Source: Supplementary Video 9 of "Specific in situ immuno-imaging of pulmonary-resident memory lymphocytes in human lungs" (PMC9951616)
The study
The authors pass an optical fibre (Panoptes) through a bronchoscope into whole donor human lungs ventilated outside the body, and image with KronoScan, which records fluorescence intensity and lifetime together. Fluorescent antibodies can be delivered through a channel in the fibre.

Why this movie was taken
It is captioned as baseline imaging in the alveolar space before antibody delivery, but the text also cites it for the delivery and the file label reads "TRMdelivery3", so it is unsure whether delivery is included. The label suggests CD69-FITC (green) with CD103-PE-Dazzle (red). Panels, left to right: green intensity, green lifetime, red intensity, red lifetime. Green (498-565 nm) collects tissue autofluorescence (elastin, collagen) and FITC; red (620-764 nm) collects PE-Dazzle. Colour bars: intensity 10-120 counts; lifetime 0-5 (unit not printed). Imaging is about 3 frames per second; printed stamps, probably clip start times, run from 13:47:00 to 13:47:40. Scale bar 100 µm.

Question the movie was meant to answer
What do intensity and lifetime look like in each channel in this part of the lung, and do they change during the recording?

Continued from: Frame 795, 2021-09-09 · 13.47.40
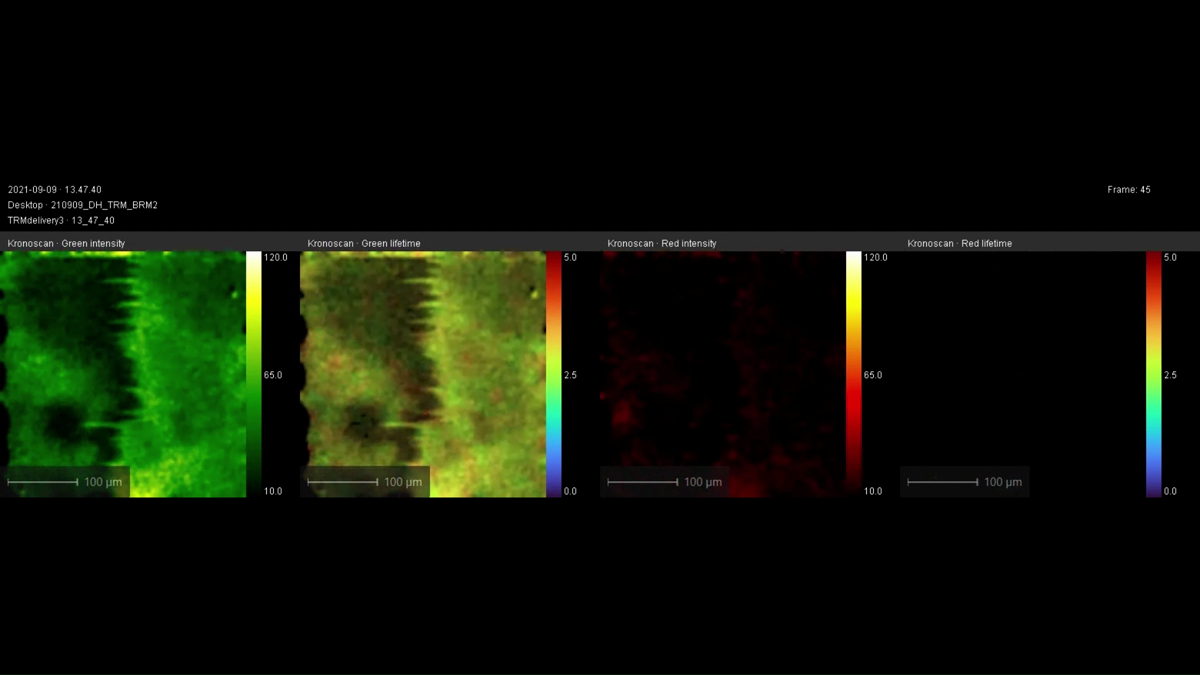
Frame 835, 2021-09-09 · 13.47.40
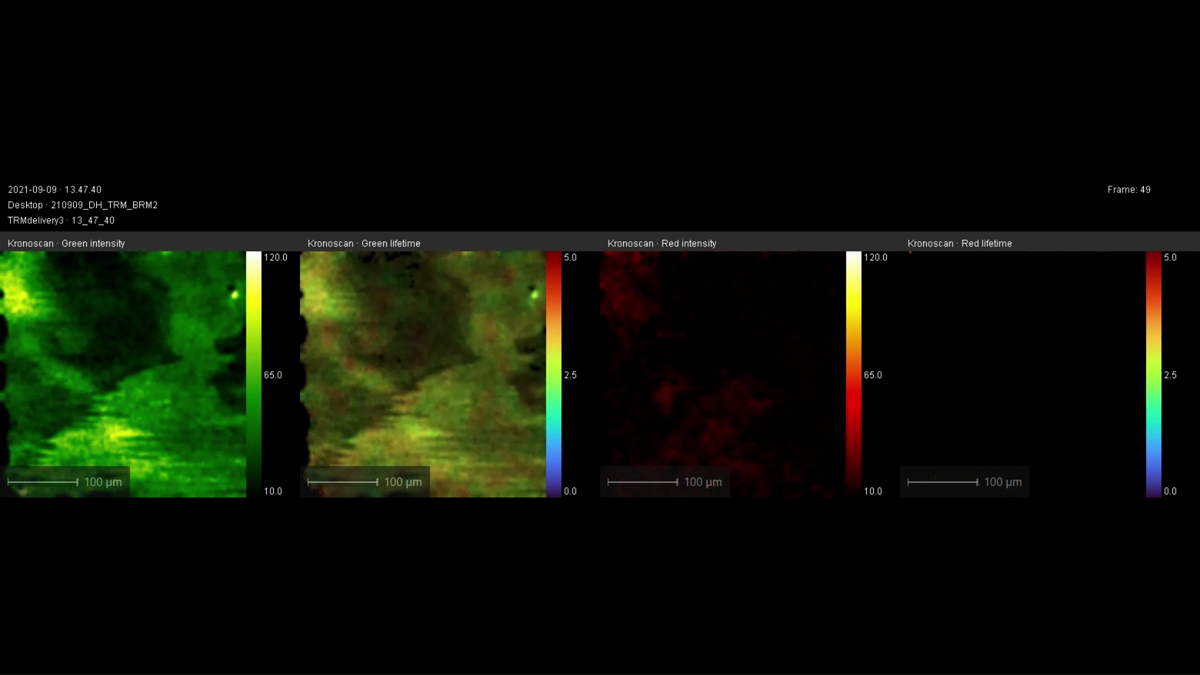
The boundary between the fibre and the alveolar wall swings repeatedly over about 1.3 seconds, as a gas-liquid meniscus would if disturbed by a breath or fluid flow. It first bulges while the haze and dark pocket beneath barely move, so wall and bright layer are probably separate, which supports fluid over vibrating septum. The bright layer then crosses the dim side as one flat-edged band. Occupying about a seventh of the scan, it suggests a surge of roughly 45 milliseconds. A third of a second later the layer has retreated behind a smoother, slanted edge, then it spreads back across the lower field with jagged margins.

Red signal surges with the band and the bright wedge below it, with small patches of lifetime near 2.5-3, then nearly vanishes. The band and wedge are far redder than first-clip matrix of similar green brightness and move with the liquid, as unbound PE-Dazzle would, though another fluorescent fluid remains possible. Green lifetime stays near 2.9, so FITC is unresolved. No compact CD103-bearing cell remains after the retreat.

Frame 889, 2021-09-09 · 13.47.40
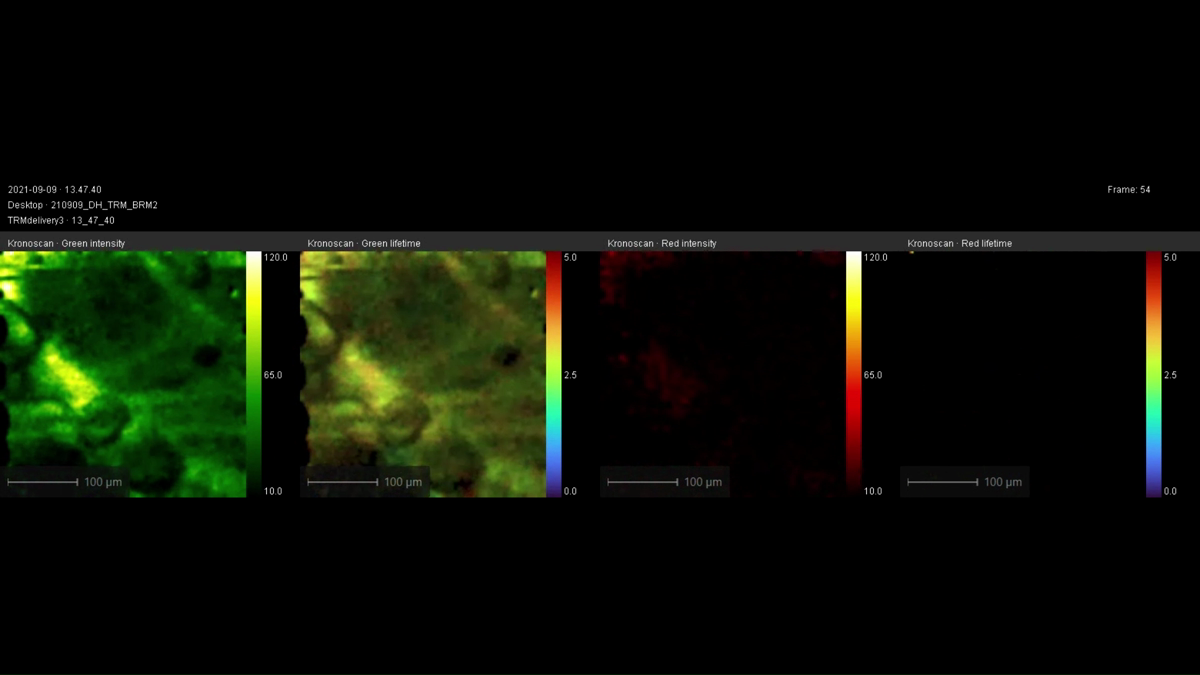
The disturbed gas-liquid layer is breaking up into small bubbles over about 1.7 seconds, while the alveolar wall shows through again. The meniscus vanishes within the first third of a second. In its place are round bodies mostly about 30-70 µm across, some with a dark rim and brighter centre, as small gas bubbles bending light would look. Alveoli are usually larger, and these rings lack fibrous walls. One ring, about 50 µm across, holds its outline for two-thirds of a second while drifting about 35 µm, then is gone from that place; a similar ring appears roughly 100 µm away, perhaps the same bubble carried along. A neighbouring cluster dwindles to a single dark spot, perhaps by merging or escaping.

A diagonal strand, probably septal elastin, reappears and stays nearly in place while the bubbles change, supporting liquid over tissue. Near the bubbles, bright matrix or fluid is rearranged quickly, ending as a wedge roughly 100 µm long.

Red signal is faint, concentrated in that wedge, with essentially no lifetime; green stays near 2.8. Bubbles make fluid delivery more plausible, but neither its antibody content nor binding to CD69/CD103 cells is shown.

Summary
The alveolar wall is a moving sheet of septa whose elastin and collagen autofluoresce, so the fibre sees whichever stretch is against it. In the 13:47:00 clip (frames 60-94, about 12 s at 3 frames per second), the septa slid past, paused and flexed around dark, probable airspaces, with ventilation the likely driver. The 13:47:40 clip (about 18 s) opened on different tissue. A thin, probably elastin-rich strand slipped (frame 9, about 3 s), the wall tilted, and contact was partly lost around frame 28 (about 9 s). At frames 29-30 (about 10 s) a rimmed round body and then a bright, flat-edged sheet passed, the first spread of red signal appeared, and haze without sharp strands stayed over the wall. Around frame 42 (about 14 s) a nearly uniform bright layer with dark pockets covered the wall in both channels. The layer swung, retreated and broke into rimmed bubbles by frame 54 (about 18 s) as a strand reappeared. Gas trapped in liquid, probably delivered antibody solution arriving from frame 29 onward, explains this best; compressed, moving tissue is not fully excluded, and no injection is recorded. A small bright body at the field's edge kept one position in both clips and in other recordings through this fibre, so it is on the fibre, not a cell.

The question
The movie answers it largely. Green intensity changed greatly, but green lifetime hardly did: mostly 2.5-3 in matrix and near 2.9 in the bright layer. A similar bright sheet after another antibody delivery through this fibre also reads about 2.9, so green lifetime cannot separate solution from matrix. Dim tissue looked more mixed, probably from few photons. Red intensity was almost absent through frame 28 of the second clip, even on bright matrix, rose at frames 29-30 and most strongly around frame 42, then fell. At equal green brightness the layer was much redder than first-clip matrix, so a different red source probably arrived. Red lifetime, about 3.1-3.6 at frame 42, appeared only when signal sufficed and overlaps labelled cells in recordings after delivery. The first clip and the second up to frame 28 fit baseline; the rest fits delivery without proving it. No CD69/CD103 cell is identified. Brightly labelled bodies in the paper's recording after delivery have green lifetimes of about 2.1-2.4, a shift not seen in any compact body here.

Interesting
First, the rounded bodies in frames 42-54 are probably gas bubbles; one held its outline for about two-thirds of a second while drifting. Surfactant might stabilise them. I am fairly confident of bubbles, not of surfactant's role. Delivering dye-free saline, with and without surfactant, while recording flow and airway pressure would test both.

Second, red rose out of proportion to green when the sheet and layer arrived, yet equally bright material within single frames differed in red. Unbound PE-Dazzle explains the rise best; blood, pigment or matrix may add the unevenness. The excess is clear; its source is moderately certain. Spectral imaging before and after antibody or vehicle delivery, then histology at the same site, would help.

Third, a first-clip patch beside the junction with green lifetime near 2.4, against about 2.7 overall, persisted over several frames, so it may be more cellular tissue, perhaps richer in flavins or macrophages. Confidence is low. Photon-matched lifetime fits, repeated passes and registered biopsy with CD68, CD3 and elastin staining would test it.

